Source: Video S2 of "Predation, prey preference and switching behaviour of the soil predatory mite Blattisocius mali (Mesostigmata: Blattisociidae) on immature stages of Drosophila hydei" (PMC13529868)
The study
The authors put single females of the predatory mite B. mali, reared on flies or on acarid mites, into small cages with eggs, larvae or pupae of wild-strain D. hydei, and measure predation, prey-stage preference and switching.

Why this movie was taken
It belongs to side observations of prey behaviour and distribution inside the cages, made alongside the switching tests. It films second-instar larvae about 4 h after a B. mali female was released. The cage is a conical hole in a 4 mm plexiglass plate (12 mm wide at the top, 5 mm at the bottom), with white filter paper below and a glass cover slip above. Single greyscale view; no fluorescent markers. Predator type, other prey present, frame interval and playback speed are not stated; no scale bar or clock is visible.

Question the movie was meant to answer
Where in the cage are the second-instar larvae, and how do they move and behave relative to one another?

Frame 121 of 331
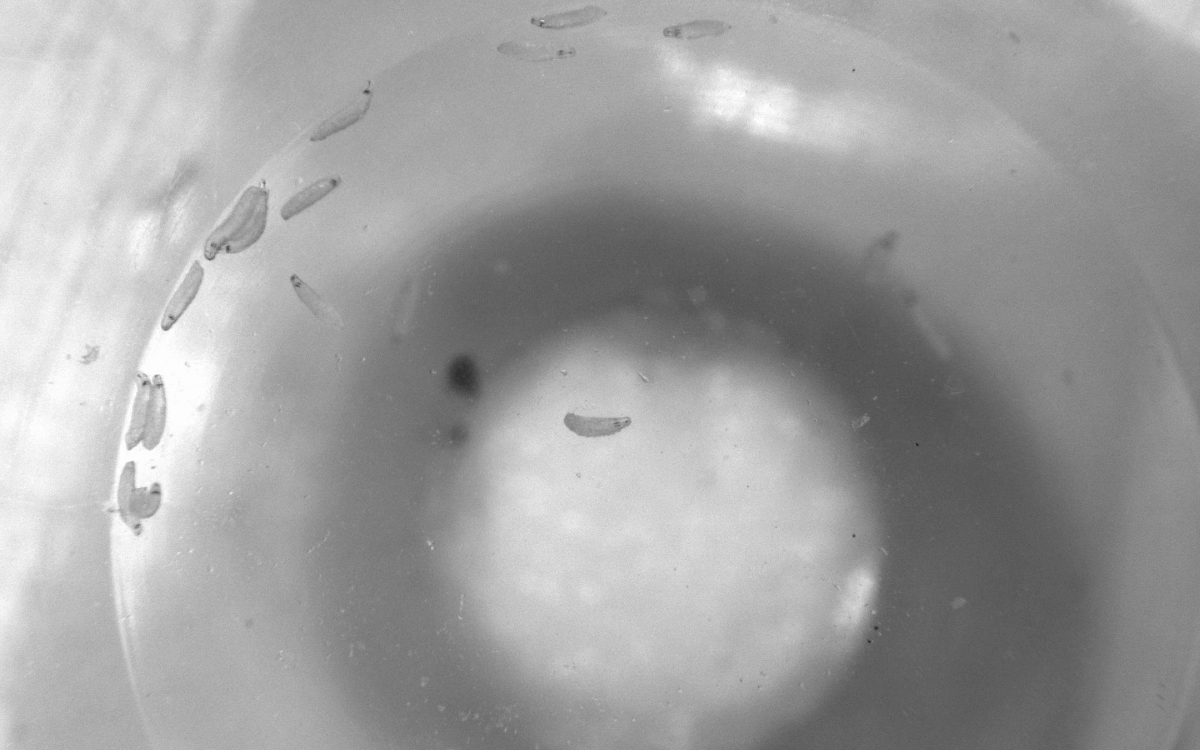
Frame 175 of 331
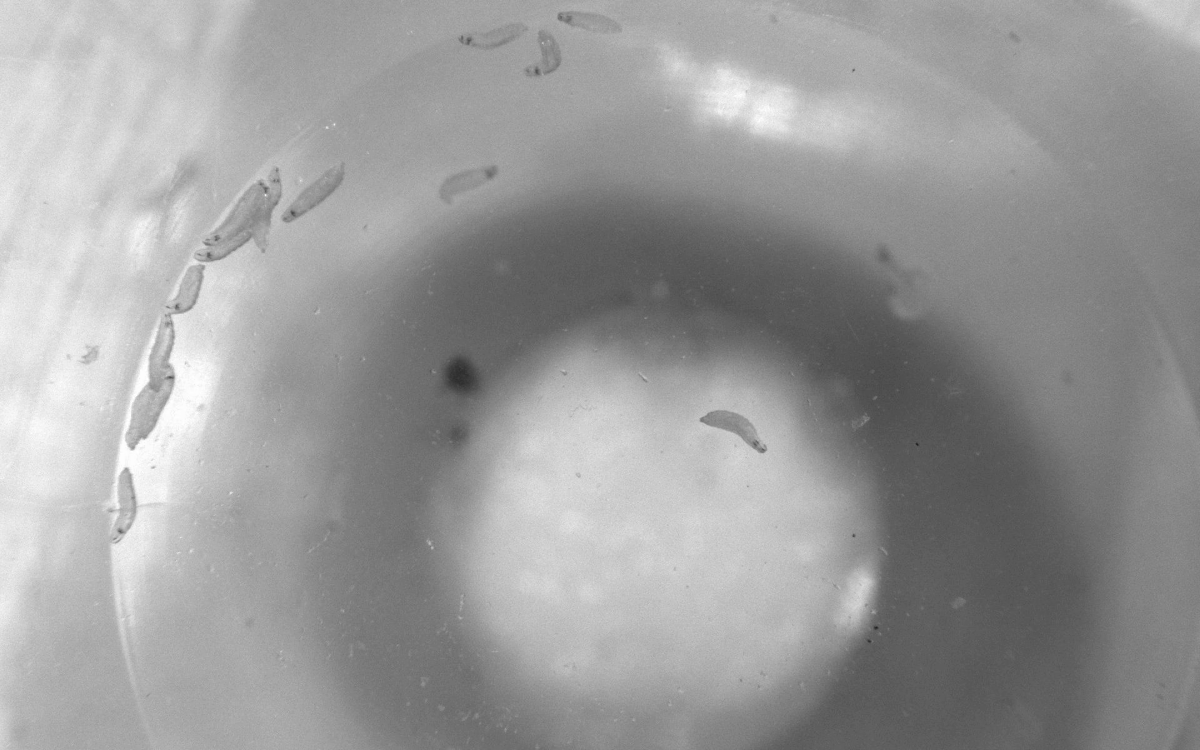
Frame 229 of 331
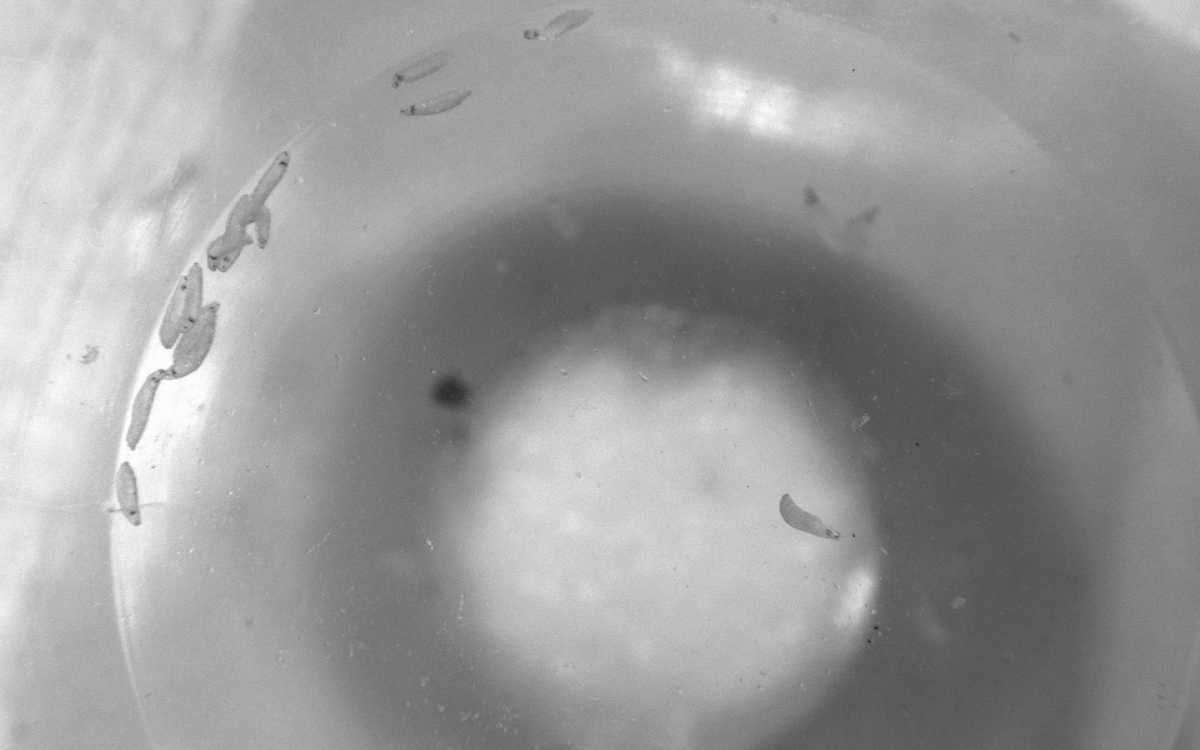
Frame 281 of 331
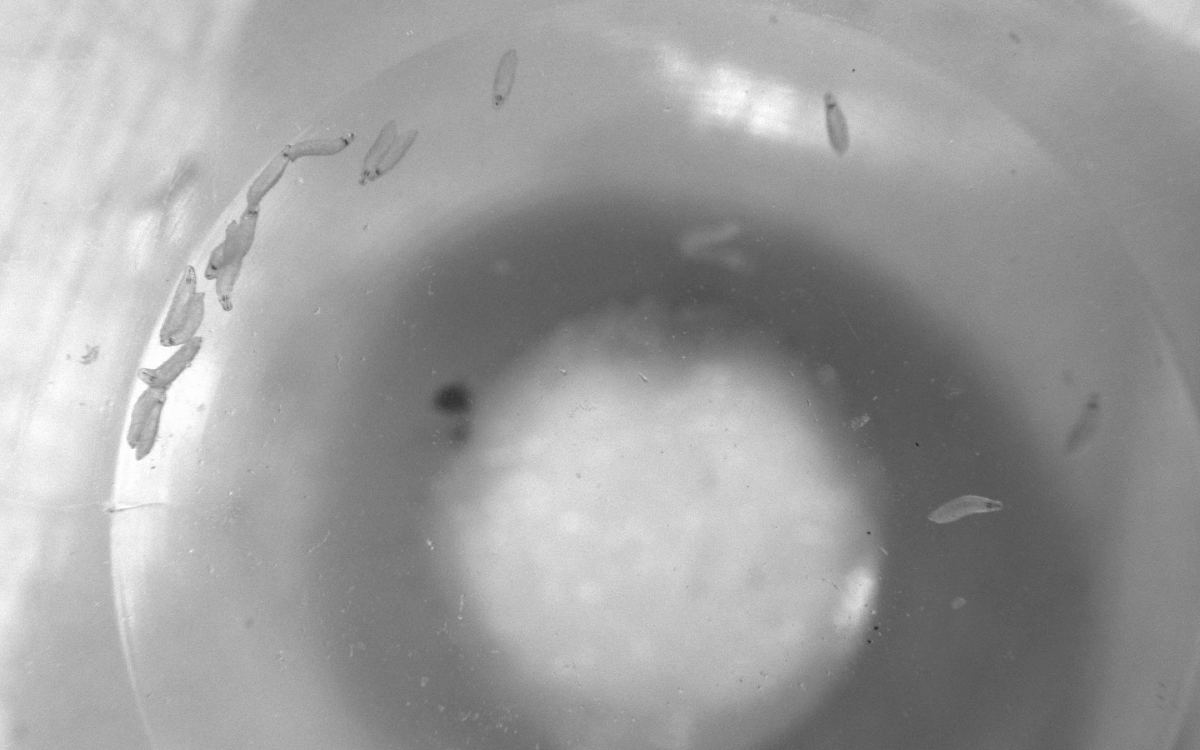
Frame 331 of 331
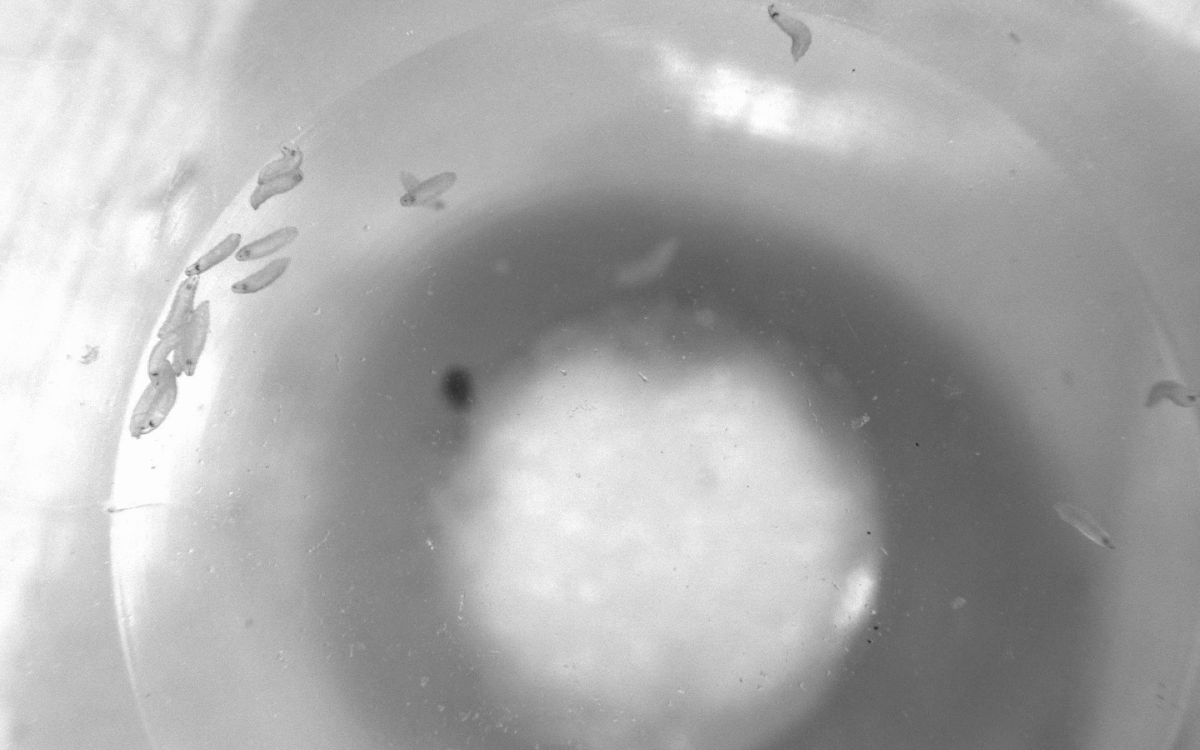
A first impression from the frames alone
The mite comes to a fixed dark spot, settles beside it, and the spot becomes hard to see late in the movie. The notes describe the mite as nearly still but do not mention the small dark spot at its resting place. The spot is present from the first frames, before the mite arrives, and the kymograph shows it as a steady dark line. The mite track dips onto or very close to this line near frames 100-104, backs off slightly and stays beside it. The spot is clear through about frame 283 but faint or absent in frames 312-331, around when the mite shifts and turns near frame 295. A prey remnant, faecal deposit, surface flaw or shelter could explain the spot. Inference: the mite may have stopped at a food or refuge site rather than rested at random. Feeding cannot be shown at this focus, and the mite or a pale larva could simply hide the spot late on.

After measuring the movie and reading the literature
Mite pauses beside a blurred dark spot
A predatory mite walking round the cage floor reaches or nearly reaches a small dark mark, backs off and stays close by; the mark turns pale late in the film, but it had already turned pale and dark again three times, so the film does not show feeding or sheltering.

What cannot be tested comes first: feeding, the identity of the spot, and attraction to it. There is one mite, one spot and one arrival, all out of focus.

What is seen. A small round dark spot lies at the edge of the paper floor before the mite comes and its fitted centre stays within about 3 px. The mite rests elsewhere on the floor edge for the first 18 or so frames, runs off to the right, returns along the edge, and at frames 102-103 its narrow end reaches or nearly reaches the spot. It backs off within two or three frames and then stays 31-62 px away, about 0.6-1.6 blurred body lengths, to the end. So 1 of its 2 rests is beside the spot and 1 of 2 is not.

The late fading is real, but it is the last of four. The spot pales at 142-160, 229-231 and 240-250 and darkens again each time; at 292-294 it pales more strongly and stays pale for the remaining 37 frames, weakened rather than gone.

I first thought pale larvae hid the spot. One does so in frames 92-101. But a direct comparison went against that idea for the later fades: the passing larva brightens the spot, its left side and the area below together, whereas the last fade brightens the spot alone and darkens the area just below it. Its map resembles the reversed 240-250 fade (r about 0.9) and not the larva passage (r about 0.4). The spot therefore seems to switch between a compact and a diffuse look. Why is unknown: a change in height, moisture or light path, or something moving slightly in place, are all untested.

Does the mite cause it? The last fade begins as the mite starts to pull back and turn, and part of the step is the mite's own blur leaving the gap. Over the whole stay, however, steps in the spot follow mite steps no better than chance shifts, and less than in two empty control boxes. Earlier fades of the same kind reversed, which argues against food being used up. A removed or shifted food remnant at 292-294 is still not excluded.

Debris along the floor edge in S3 and S4 and the wax used to fix the paper make an ordinary mark likely. The nearest known report describes females of this species standing still at chamber ends and attacking when flies stop; another mentions returns to partly eaten eggs. The source text read and the full supplement do not mention this pause.

Conclusion: observation confirmed in one film; food or refuge cannot be told; interest low.

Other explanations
1) The spot is food or prey remains that the mite probes or feeds on, and part is removed or shifted at 292-294 (about 15%). For: contact or near contact at 102-103, 38 frames at closest range, change confined to the spot with darkening just below it, timing with the mite's withdrawal. Against: backed off within 2-3 frames of contact, earlier fades of similar shape reversed, mouthparts unresolved.
2) Refuge or scent mark that holds the mite (about 15%). For: about 220 frames within 62 px. Against: 1 arrival; 1 of 2 rests elsewhere; a random stop on the roughly 1,400 px floor edge has about an 8% chance of falling within 60 px (inference).
3) A pale out-of-focus larva over the spot: shown for frames 92-101; for the last fade about 10%, since left and lower surroundings do not brighten and no larva outline is seen.
4) Global brightness or image drift: rejected for the fades (locally normalised; left box flat; drift 0.4 px or less). A local change of height, moisture film or light path at the spot is not excluded and would give a compact-to-diffuse look.
5) A small living animal at the spot: under 5% as a walking one, since the centre is fixed; a slight movement in place is not excluded.

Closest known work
Nearest: PMC9961106 (opened): B. mali females "not infrequently" remained stationary at one end of the chamber or nearby, and attacked when a fly stopped there; possible scavenging on freshly dead flies is also reported. Same: waiting at a chamber boundary, staying with remains. Differs: adult flies, known hosts. What is left as new here is only one pause beside an unidentified mark.
PMC10531691 (opened): citing earlier work, some B. mali females returned to partly eaten D. hydei eggs and finished them. Differs: the remnants were known to be eggs.
PMC13634003 (opened): similar cages; nothing relevant in the passages searched.
PMC13529868 (source, opened): does not mention it in what was read. Five literature searches gave no closer case.

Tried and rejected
Larva masking as the main cause of the fades: proposed in my first draft, rejected for the last fade after comparing difference maps. Circular-shift test of mite and spot steps with eight control boxes: no special coupling. Movement of the spot: none measurable. Contrast variability before against after arrival: spoiled, because a larva brightened the reference box near frames 50-55, not used. Mite orientation as a cause of the fades: no consistent link by eye, as the mite lies crosswise in both a faded stretch (142-158) and the darkest one (254-292). The tracker clipped at y = 280 around frames 25-31, so speeds there are rough. In a check the ends of the rest periods were not printed, only their starts.

